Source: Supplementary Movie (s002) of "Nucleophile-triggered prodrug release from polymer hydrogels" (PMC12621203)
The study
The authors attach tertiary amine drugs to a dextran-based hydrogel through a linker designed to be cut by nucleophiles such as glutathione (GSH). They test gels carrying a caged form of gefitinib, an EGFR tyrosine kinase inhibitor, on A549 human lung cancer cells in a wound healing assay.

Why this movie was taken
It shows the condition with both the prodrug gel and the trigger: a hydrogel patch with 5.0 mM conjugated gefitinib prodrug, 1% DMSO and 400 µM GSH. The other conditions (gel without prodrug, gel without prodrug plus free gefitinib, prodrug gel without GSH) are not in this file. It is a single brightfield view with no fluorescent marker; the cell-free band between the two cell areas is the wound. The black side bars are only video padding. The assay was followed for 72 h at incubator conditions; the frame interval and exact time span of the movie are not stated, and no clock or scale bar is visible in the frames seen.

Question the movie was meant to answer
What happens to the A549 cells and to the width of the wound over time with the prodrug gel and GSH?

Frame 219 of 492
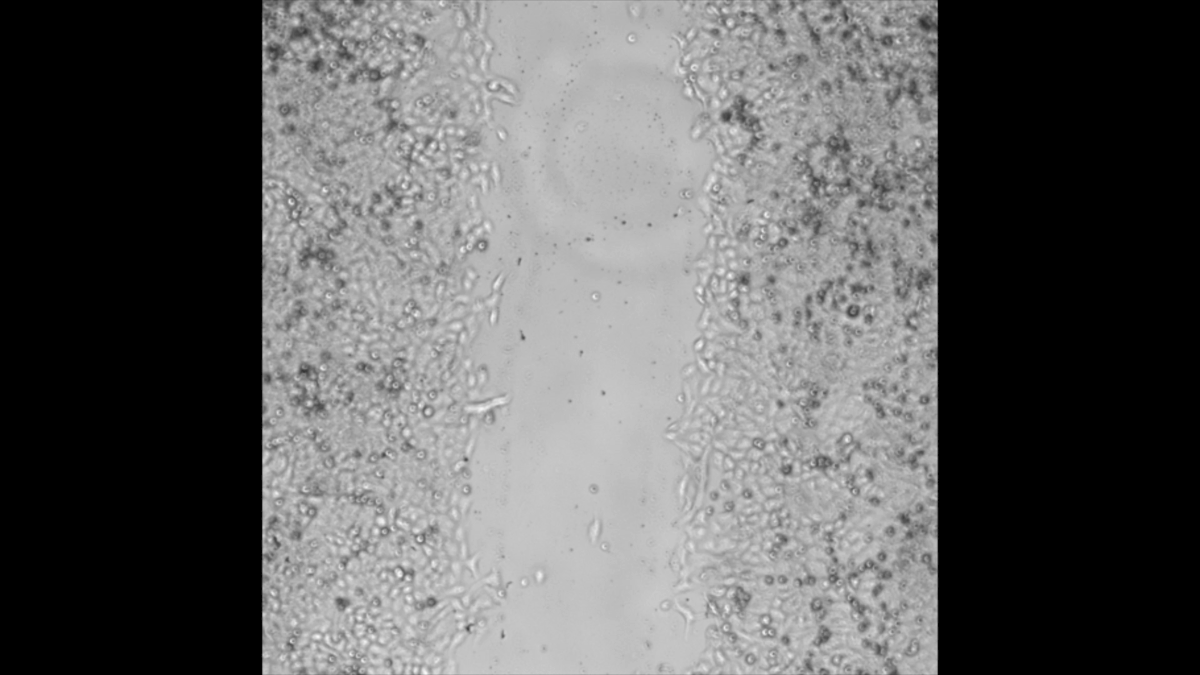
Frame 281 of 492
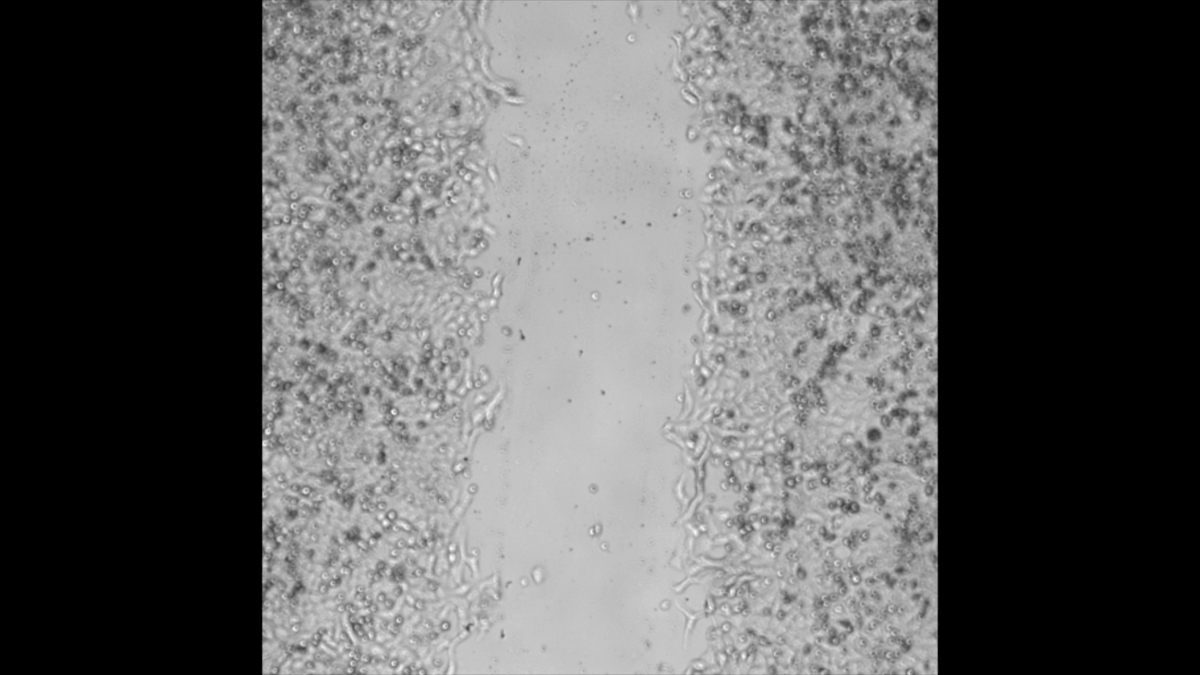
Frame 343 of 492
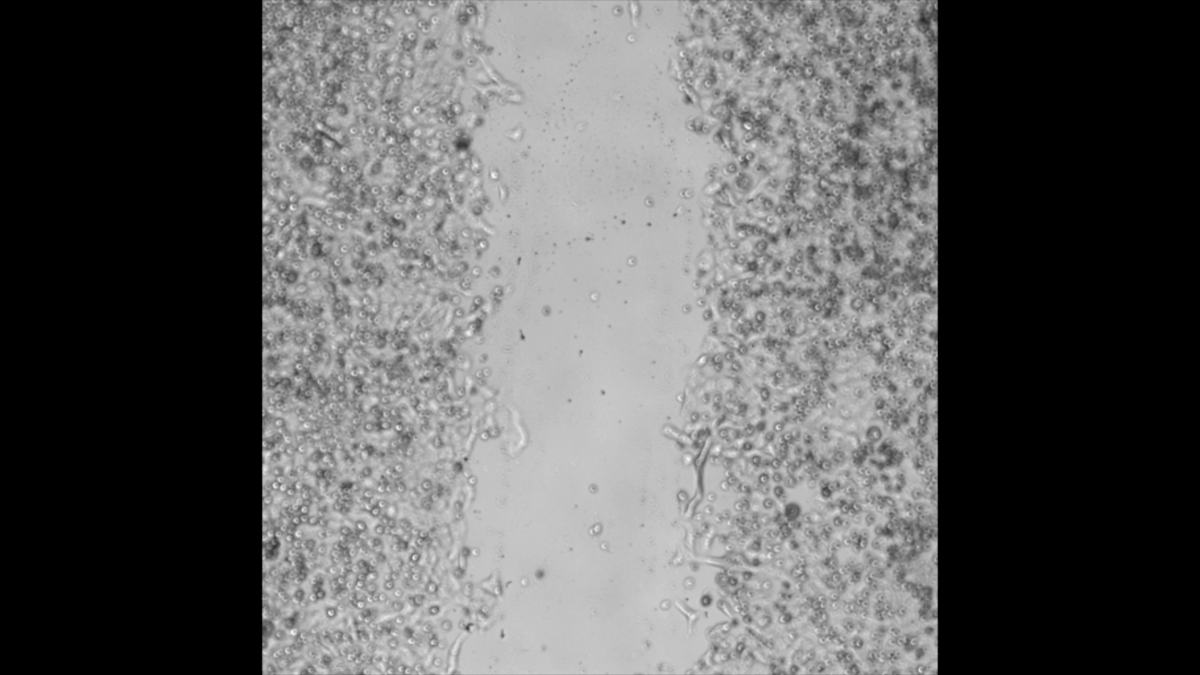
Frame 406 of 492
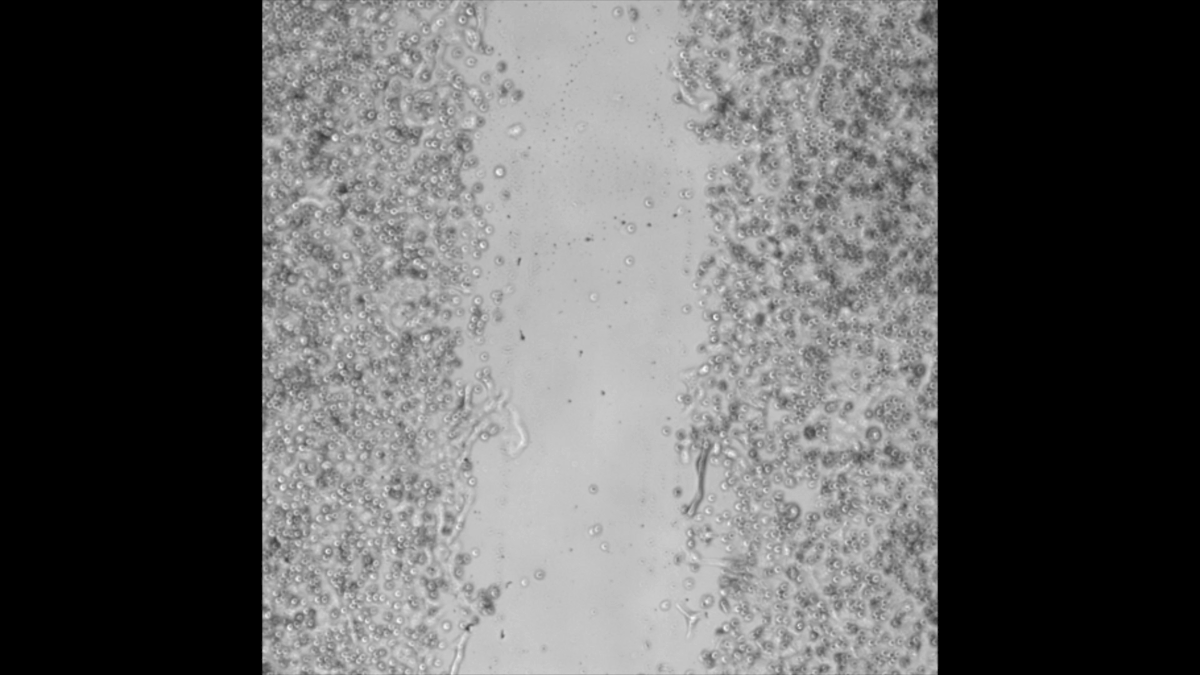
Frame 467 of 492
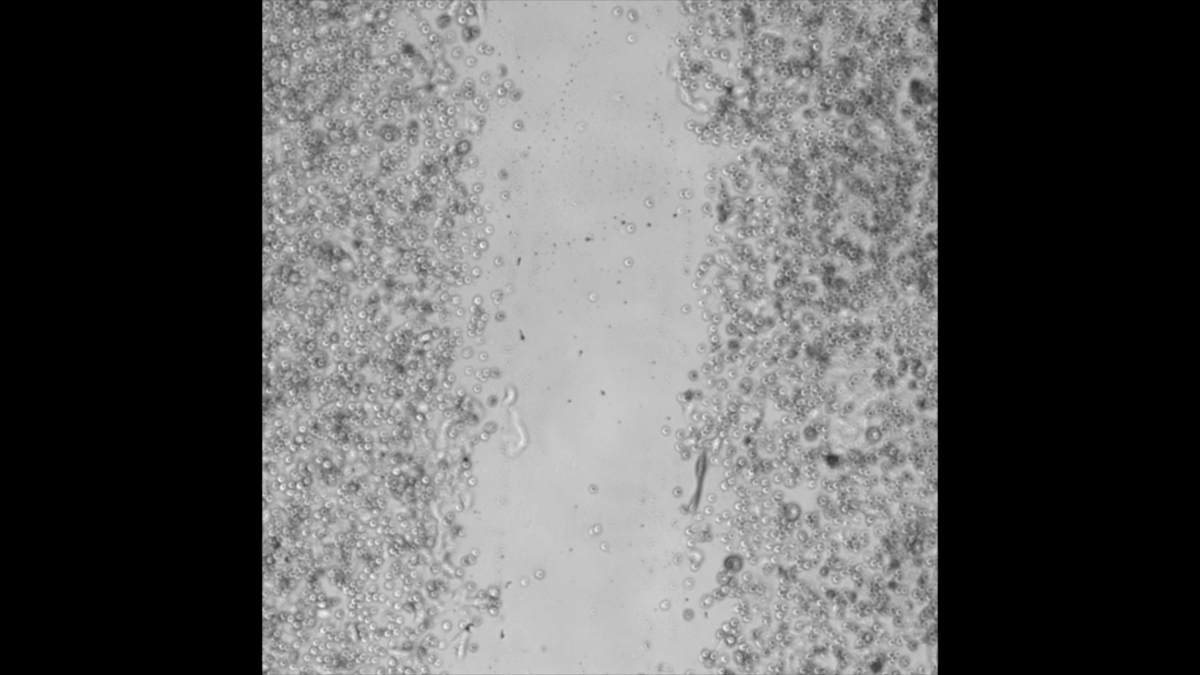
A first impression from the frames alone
After a long period of migration and division, the sheets fail within a short window. Seen: both sheets advance and form doublets to about frame 219 and largely stall by 281. Most remaining flat interior cells are then replaced by round bodies by about 343-362. If the images span 72 h evenly, about 40 h of tolerance is followed by a collapse lasting roughly 9-12 h. Inference: the late, steep change looks more like a threshold than a gradual dose-dependent slowing of migration. Possible causes are accumulating free gefitinib, exhausted glutathione buffering, medium depletion or acidification, or loss of adhesion spreading between neighbours. The movie cannot choose among them, but the delay itself can be tested.

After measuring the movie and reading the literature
Drugged cell sheets round up gradually, edges last
In one field of lung cancer cells with a drug-releasing gel, the two cell sheets end as round, still bodies, but this spreads over more than a day and reaches the wound edge last, instead of being one sudden collapse of the whole sheet.

What cannot be tested comes first: there is one movie, one field, no viability dye, no clock and no control movie. Death and its cause are inferred.

The movie holds 72 images, about one per hour, so the reader's window is about 41-53 h. The change behind the right margin is real: flat cells remain visible at image 41 and mostly round bodies with bare patches at 48-53. Both sheets then become still.

A collapse of whole sheets in that window is not supported. A held-out texture classifier puts at least half of the rise after image 24 inside the window in only 1 of 16 row blocks. Pooled, 51% comes before and 35% inside, with widths of 23-46 h. Dark bodies level off before or near its start.

Rounding reaches the wound margin last: later than deep in the sheet in 16 of 16 blocks, by a median of 16-17 h, and in full order in 13 of 16. Blocks are neighbours, and the right-deep fits are loose.

Several measurements favour the reader. In tiles with little dark cover, the rise is split evenly, 42% before and 43% within the window; in the right margin strip about 52% falls within it. Many early round tiles do not stay round (12-69% do, from image 24), so early failure is overstated, probably by passing or overlying bodies. Local motion at the margins rises again near image 42. The classifier also misnames 26% of tiles in image 0. So the spread is broad, but true loss of the flat layer is likely later than the raw curve, and fairly quick near the right margin.

The delay is in the paper: about 36 h of closure, then a plateau at 25.2%, attributed to kinetics limited by diffusion. Fig. 5c shows slowing by 12-18 h; I find the stall at about 31 h. Rounding over time is not plotted in Figs. 1, 3, 4, 5 or the graphical abstract; the supplement is unread.

The likeliest cause is slow action of gefitinib on A549 cells: the IC50 falls from 31.6 to 6.6 µM between 24 and 72 h, and few cells die in 24 h at 20 µM. Release itself looks fast in Figs. 3 and 4, although not with the gefitinib gel and cells. The same block analysis on the control movies with a death dye would decide whether margin-last rounding is caused by drug or by crowding.

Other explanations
1. A late threshold (accumulated drug, exhausted glutathione). For: right margin strip, about 52% of the rise in 12 images in lightly covered tiles; motion rise near image 42. Against: 1 of 16 blocks reaches half; margin lags by 16-17 h. About 15% as main explanation for whole sheets; thresholds in single cells are not excluded.
2. Shed bodies lie over a sheet that is still flat. For: early round tiles are often temporary, and no-drug gels also show dark bodies at 72 h over a closed sheet. Against: margin-last order and gradual rise remain in lightly covered tiles, on both sides. Contributor to the early rise 60%, whole explanation 10%.
3. Crowding, nutrient loss or acidification in the dense interior. For: interior first. Against: no-drug gels close the wound, only seen as stills. Contributor 20%.
4. Imaging artefact. The frame 158 change shifts the edge and crescent detectors, and the right-deep rise before image 24 may be interior texture or focus. Under 5% for the late change.

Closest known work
Nearest: PMC12621203 (source, opened): same condition, delay and plateau; what is left is the time course and margin-last order of rounding. PMC8189783 (opened): gefitinib alone lowers A549 viability with dose and time, and raises apoptosis at 40 µM; no gel, no time-lapse. PMC6085389 (opened): A549 72 h IC50 12.21 µM, few die in 24 h at 20 µM, GSH stable up to 10 µM; no sheets imaged. PMC4461398 (opened): caspase-8 activity threshold for death in HeLa with TRAIL and receptor antibodies; conceptual analogue only. PMC7013061 (opened): N-acetylcysteine plus gefitinib raises apoptosis and lowers migration in PC-9/GR; other cells, no prodrug. PMC6327619 (not opened, search listing only): cytotoxic compounds in wound assays. No search was made specifically for margin-last rounding under drug.

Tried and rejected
A crescent template marked flat cells and jumped at frame 158; discarded. Bare-area measure too strict, under 0.2% after about image 16. Similarity to the last image only says things still shift. First classifier used absolute contrast; repeated with contrast-normalised features, then by blocks, persistence and light cover. It assumes images 24-26 are flat and 67-71 round, and cannot see beneath bodies. Wound width steps by 26 px at image 23 from illumination, so absolute closure is approximate. Earlier emphasis on slow drug accumulation was withdrawn after Figs. 3 and 4.

